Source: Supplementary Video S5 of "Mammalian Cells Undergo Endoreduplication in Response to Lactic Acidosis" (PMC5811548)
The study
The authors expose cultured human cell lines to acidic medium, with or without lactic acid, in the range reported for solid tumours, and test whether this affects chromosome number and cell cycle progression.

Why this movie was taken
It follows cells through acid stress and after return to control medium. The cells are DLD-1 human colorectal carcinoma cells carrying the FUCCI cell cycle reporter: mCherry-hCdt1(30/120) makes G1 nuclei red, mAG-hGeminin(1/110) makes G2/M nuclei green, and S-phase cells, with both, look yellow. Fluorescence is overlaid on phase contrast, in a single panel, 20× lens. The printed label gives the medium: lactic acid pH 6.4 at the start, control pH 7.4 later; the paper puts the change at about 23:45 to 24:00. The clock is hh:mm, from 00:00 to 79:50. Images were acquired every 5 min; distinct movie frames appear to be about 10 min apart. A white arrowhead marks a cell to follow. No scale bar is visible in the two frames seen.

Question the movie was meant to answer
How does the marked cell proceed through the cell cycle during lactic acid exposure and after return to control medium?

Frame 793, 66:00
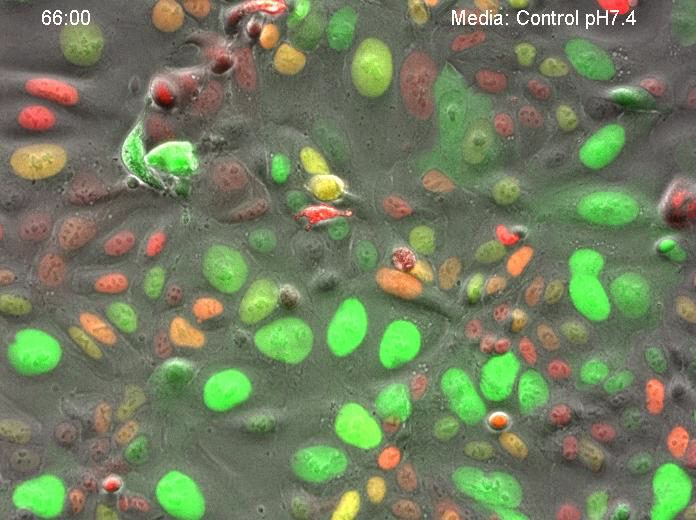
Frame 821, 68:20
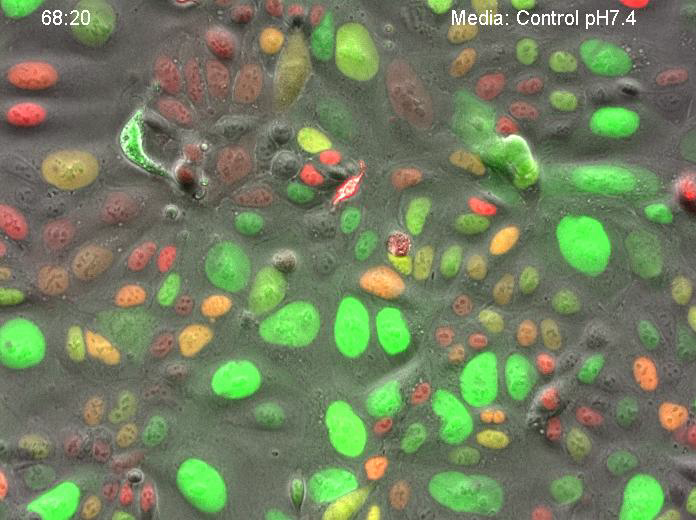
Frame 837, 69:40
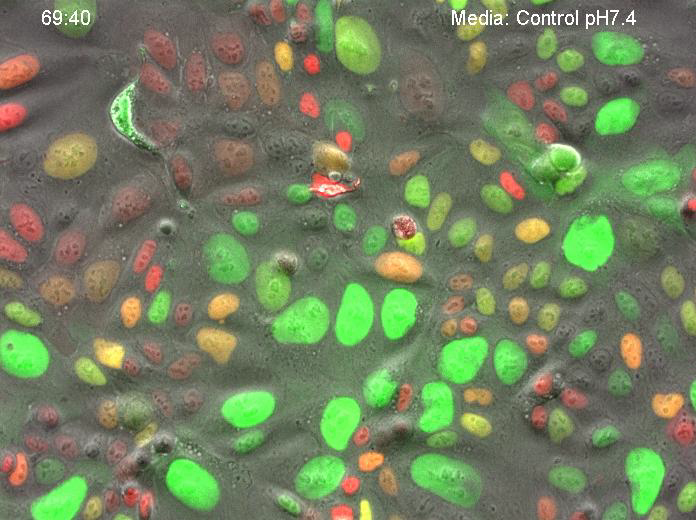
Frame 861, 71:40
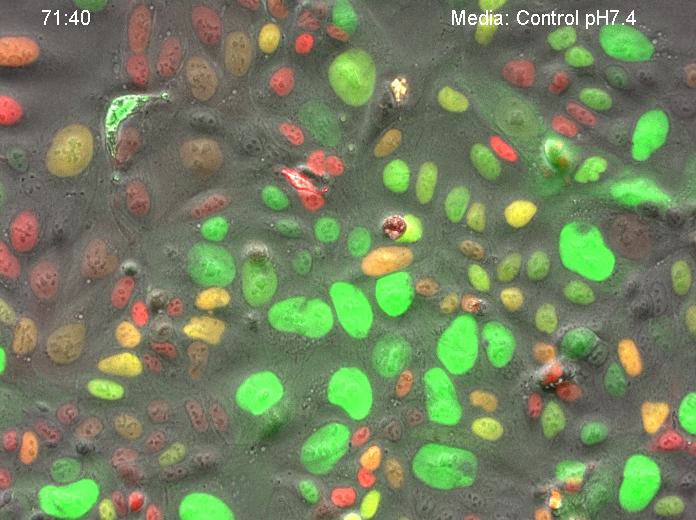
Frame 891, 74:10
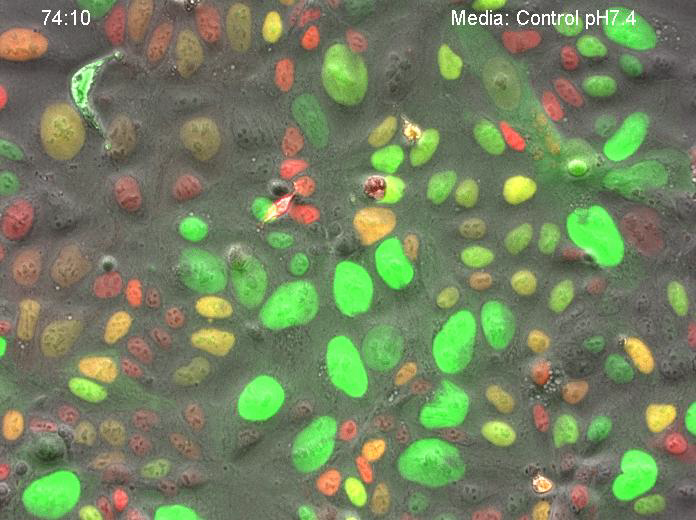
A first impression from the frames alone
Slow Geminin loss without division about two days after acid removal: possible late second mitotic bypass. Seen: this nucleus is clearly Geminin-positive at 66:00–70:40, then fades through 71:40 and 74:10 to a faint, soft-edged patch at 77:30–79:50. No rounding or daughters appear in the sampled frames, and the very large nuclei beside it stay bright, so general bleaching is unlikely. The notes describe only prolonged Geminin retention here. Inference: slow APC/C-Cdh1 activation in G2 may be recurring long after acid, which would be an endocycle-like programme instead of a one-time acid effect. Against this, Cdt1 has not clearly risen. Probe leakage through a damaged nuclear envelope, defocus, a covering cell or early death could also explain it.

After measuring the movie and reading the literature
Five enlarged nuclei lose G2 marker without dividing
Long after acid was removed, five enlarged cancer cell nuclei in two movies slowly lost the marker of the pre-division stage with no division seen, but none clearly restarted a cycle, so this may be an exit from the cycle or poor health and not a repeated doubling programme.

What could not be tested comes first: the movie has no DNA, replication, mitosis or viability marker. The one available test of a return to G1, reappearance of Cdt1, went against it: 0 of 5 fading nuclei became clearly red.

The nucleus the first reader picked does what was described. It is a moderately large Geminin-positive nucleus in the lower centre. Summed green falls by about 65% in 10 h and still halves after the cell has flattened, while 0 of 4 green neighbours fall. The late background is stable, so bleaching and display scaling fail, and no probe appears in the cytoplasm. Much of the first dimming, at 70-73 h, is spreading: a mask that follows nuclear size shows nearly all the summed loss later. No sphere or daughters appear.

A second large nucleus in this movie fades likewise, and so do three in Video S4, to about a quarter or less. These five were selected by eye. Most large nuclei stay green: 17 objects at both 66:40 and 79:50. The 24 h control is too short to show whether this is absent without acid.

Is it a second bypass? Only the target was followed back to the first frame. Its weak green vanished within four hours in acid, with no division seen, while one neighbour kept its own. It then became clearly red, mixed at about 44 h and later green. So a full reporter cycle separates the two losses. But the early signal is faint, displayed green jumps when medium is changed, and part of the trace uses frames 100-200 min apart.

Is it an endocycle? Not shown. One S4 nucleus stays red-free for another 18 h, with a slight upward drift of green. G2 exit is the leading reading, a new G1 less likely, and an ailing cell or failing reporter remains possible.

The paper reports mitosis-free green-to-red transitions in acid and in the first cycle after release, and shows one endoreduplicated cell later dividing three ways. I found no account there of Geminin loss in the following G2. Repeated mitosis-free FUCCI cycles are known in paclitaxel-treated ovarian cancer cells, with red return. This is a new case of a known kind: the signal loss is real in five nuclei, its cause untested. Longer imaging with DNA-content, replication and viability markers would separate the readings.

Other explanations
1. G2 exit or senescence-like state (about 40%; the leading branch above). FOR: no Cdt1 return in 4 of 5, one watched for 18 h. AGAINST: no marker; the target was also only faintly red (7-18) from about 4 h to at least 17 h after its early loss, so slow Cdt1 return is possible.
2. G1 reset, an endocycle (about 25%). FOR: the paper's first-cycle examples; faint red in 1 of 5. AGAINST: 0 of 5 clearly red.
3. Ailing cell or falling reporter expression (about 25%). FOR: no viability marker; the 3 S4 nuclei showed no red in the windows viewed and were not traced back; several dying cells lie near the S4 pair. AGAINST: nuclei keep shape, no blebbing or shrinkage seen.
4. Defocus or a covering cell (about 5%). FOR: soft edge, and phase texture changes at f845-853. AGAINST: summed green halves after f885 with stable texture; red neighbours masked.
5. Bleaching or display scaling (under 3%). AGAINST: 0 of 4 neighbours fall; background percentiles stable f793-959.
6. Envelope rupture (under 3%). AGAINST: annulus 1-8.
7. Missed division (under 3%). AGAINST: one nucleus of undiminished area at every sampled time.

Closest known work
PMC5177773 (opened passages) is nearest: FUCCI Hey ovarian cancer cells after paclitaxel; 20% of giant cells made two red-to-green changes without mitosis and nuclear area quadrupled. Same: repeated mitosis-free reporter cycles after a transient stress. Differs: drug not acid, and red return was seen, which it is not here.
PMC5811548 (source, opened): same cells; first-cycle skipping only.
PMC12128980 (search abstract only): FUCCI fates of polyploid lung cancer cells after CDK2 inhibition.
PMC3474755 (search abstract only): Emi1 loss and Cdh1-driven rereplication; possible mechanism, untested here.
Left as new: late Geminin loss in 5 large nuclei after acid release, with Cdt1 staying low. Only two searches were made and the G2-exit literature was not retrieved, so this is not a strong novelty claim.

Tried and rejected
Automatic target track jumped to a bright neighbour by f885; values after that discarded and replaced by manual seeds. Automatic screen for fading tracks gave many segmentation splits and edge exits; 5 nuclei kept because viewed, so they are a selected set and no frequency is claimed. Bleaching, display change in the late window, envelope leakage and pure defocus tested and rejected. No duplicate frames f781-959. S2 not used.

